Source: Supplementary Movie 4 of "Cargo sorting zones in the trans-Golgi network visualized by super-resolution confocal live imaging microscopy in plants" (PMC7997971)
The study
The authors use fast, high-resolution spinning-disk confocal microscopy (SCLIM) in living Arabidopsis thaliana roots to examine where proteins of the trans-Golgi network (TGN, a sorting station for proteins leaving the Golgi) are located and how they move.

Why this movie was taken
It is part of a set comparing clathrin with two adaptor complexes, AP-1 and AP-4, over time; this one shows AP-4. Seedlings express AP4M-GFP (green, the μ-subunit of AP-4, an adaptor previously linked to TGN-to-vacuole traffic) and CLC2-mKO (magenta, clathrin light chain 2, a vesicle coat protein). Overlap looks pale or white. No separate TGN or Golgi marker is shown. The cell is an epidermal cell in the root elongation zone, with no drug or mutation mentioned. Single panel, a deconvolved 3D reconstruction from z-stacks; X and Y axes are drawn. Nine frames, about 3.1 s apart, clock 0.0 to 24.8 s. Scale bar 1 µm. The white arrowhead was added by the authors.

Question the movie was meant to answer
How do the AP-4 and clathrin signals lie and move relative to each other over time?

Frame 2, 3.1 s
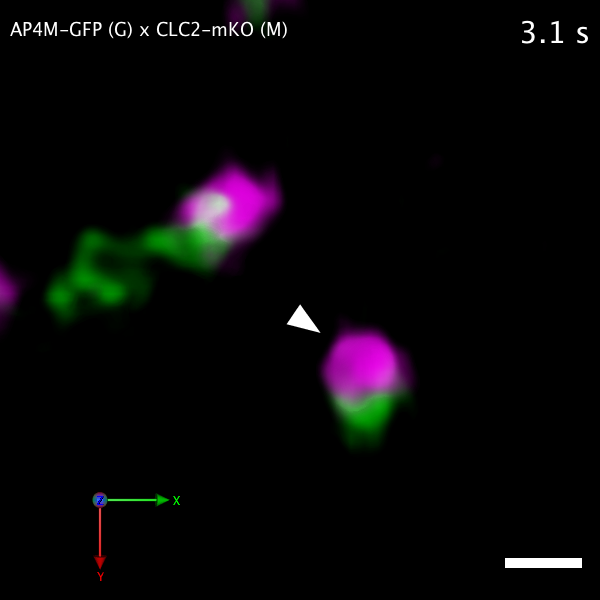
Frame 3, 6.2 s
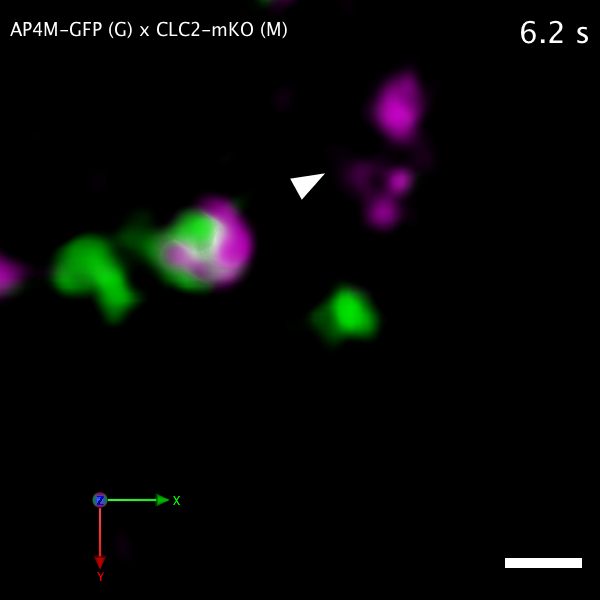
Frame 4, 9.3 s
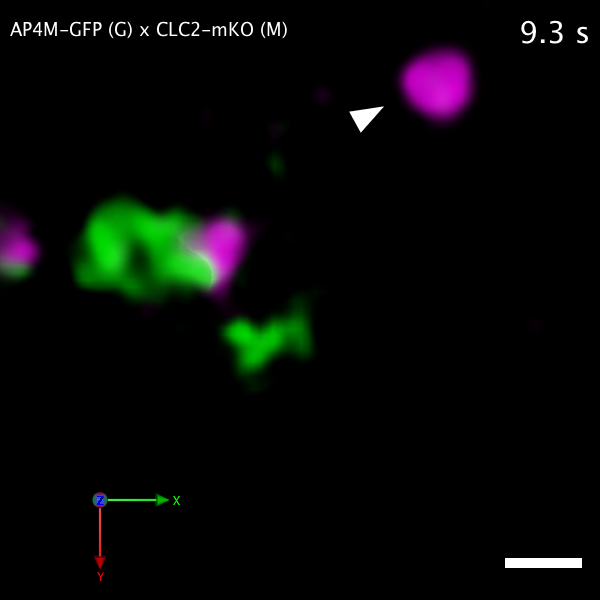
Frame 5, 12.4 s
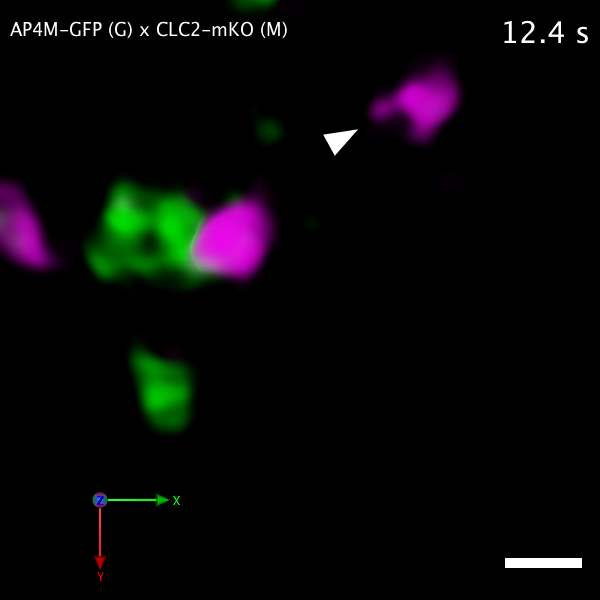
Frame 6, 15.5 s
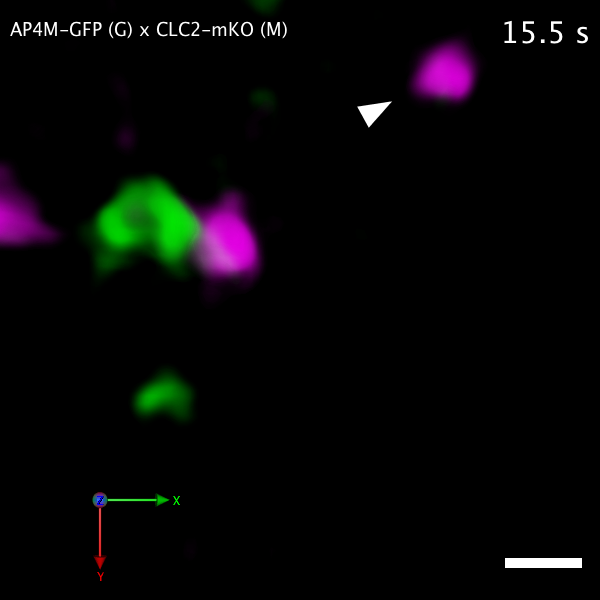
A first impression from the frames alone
A whole clathrin-rich body departs from its AP-4 zone and persists without rebuilding one. Seen: CLC2 and AP4M move together between frames 1 and 2. By frame 3 the CLC2 lies well ahead of a compact AP4M structure. From frame 4 to frame 9 one CLC2 body stays intact with at most a trace of AP4M, and that body is about a micrometre wide at frame 4. Established: single clathrin-coated vesicles are far smaller than this. Inference: a large clathrin-bearing TGN piece, not a single vesicle, may detach from the AP-4 region and live on as a separate compartment, possibly a secretory TGN fragment. AP-4 does not re-form on it during about 15 s, so AP-4 zones may not assemble by default on clathrin membrane. The break falls between frames, so identity rests on proximity and the arrowhead.

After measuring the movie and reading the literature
Large clathrin body leaves its AP-4 partner
In one event, a clathrin-rich body about one micrometre across breaks away from a neighbouring AP-4 patch and stays nearly free of AP-4 for at least 12 seconds after the split, and the paper already shows, plots and explains this same event.

What cannot be tested comes first. This movie has no TGN, Golgi, AP-1 or cargo marker, and the split falls between two volumes. So it cannot prove that the two parts were one membrane, or that the departing part is secretory.

What is seen is one real event. At frames 1 and 2 a clathrin body about 1.1 µm across overlaps an AP-4 patch. One volume later they are apart, and the patch has lost nearly all its clathrin (ratio 1.0 to 0.013). The clathrin is in two lobes at frame 3 and one body from frame 4, 0.98 µm across. Its AP-4 per clathrin is about tenfold lower than before, 0.013-0.072 against 0.25-0.31. AP-4 stays bright elsewhere, so bleaching is not the cause. Of two AP-4-touching bodies fully in view at the start, one leaves; the other stays through frame 8.

Some measurements cut the other way. A small AP-4 trace may be real, since an edge body reads lower still. The body shrinks late, where text and frame edge interfere. In Movie 6 no free clathrin object exceeded 0.59 µm, and the authors give about 500 nm, so 'a micrometre' is not typical. Some clathrin co-precipitates with AP-4.

The best reading, about 80% for this one event, is that a piece of the clathrin-rich zone detached as free TGN or a cluster of coated vesicles. Related cases help. In Movie 2 an AP-1 body leaves with little AP-4. In Movie 5 a SYP61-plus-clathrin piece leaves the Golgi-attached TGN. In Movie 3 AP-1 stays with clathrin. No other movie carries clathrin and AP-4 together.

The source paper already has all of this. Fig. 5g marks the dissociation. Fig. 5h plots the departed body keeping clathrin with AP-4 at about 0.1 or less to 18.6 s. The text contrasts ~500 nm bodies with 60 nm vesicles and proposes free TGN or vesicle clusters, with electron microscopy. Fig. 7 draws the model and Supp. Fig. 4 shows repeated clathrin departures. The 2022 review repeats the model.

The wider claim, that AP-4 zones do not form by default on clathrin membrane, rests on one event over 18.6 s and is not supported. Clathrin near the AP-4 remnant at frame 9 is effectively one frame. The score is low because the observation is right and already published.

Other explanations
1. A different clathrin compartment passed through, or two neighbours moved apart (about 15%). For: 3.4 µm jump in 3.1 s, no membrane marker, z-range only 2-3 µm, so bodies can enter or leave in depth. Against: the CLC2 on the AP-4 piece vanishes in the same volume that the new body appears, with no further body in view. Not excluded.
2. Several clathrin clusters rather than one intact body. For: two lobes at frame 3, protrusion at frame 5. Against: motion during the z-scan could split a fast body (inference); the figure encloses both lobes in one ROI. Compatible with the best explanation.
3. Size inflated by rendering. For: the authors give ~500 nm for such bodies; resolution is 180 nm; frame 4 width is 0.88-1.03 µm depending on threshold. Does not rescue a single 60 nm vesicle.
4. GFP bleaching: rejected; AP4M stays bright on the remnant at frames 3-5 and on the central structure throughout.

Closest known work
Nearest: PMC7997971 (opened; source). Same event and same explanation. Nothing of substance is left as new; it only does not state in words that AP-4 fails to return, though Fig. 5h plots it to 18.6 s.
PMC9402974 (passages opened; 2022 review): the AP-1/clathrin/VAMP721 zone matures into GI-TGN, while AP-4/MTV1/VAMP727 form another zone of the GA-TGN; no new measurement of AP-4 return in the passages read.
PMC7752856 (passages opened; 2020 review): GA-TGN and GI-TGN separate, fuse and divide; GI-TGN is poor in VAMP727; no AP-4 dynamics in the passages read.
PMC13491243 (passages opened): clathrin in post-Golgi secretion; cites the source for the zone; no AP-4 detachment in the passages read.

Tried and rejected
- Bleaching and saturation as causes of AP-4 loss: rejected.
- Bleed-through as the whole of the residual green: not established. The left-edge body reaches 0.003, below the marked body's 0.014-0.072. My first version treated the two as indistinguishable; that was too strong.
- Late shrinkage as vesicle shedding: not trusted; text, frame edge and render interfere, and Fig. 5h shows flat CLC2 to 18.6 s.
- Movie 2 unmixing: AP4M/AP-1 on the marked body 0.000-0.094, against 0.86-1.2 for the whole image. The mask selects pixels low in the other colours, so this is partly circular; Fig. 4e is the better evidence.
- Movie 6: first script failed; rerun gave 28 of 357 CLC2 objects (object-frames, not tracked bodies) low in SYP61, largest 0.59 µm. None reaches 1 µm, which speaks against micrometre size being typical.
- Movie 6 was viewed every fourth frame.

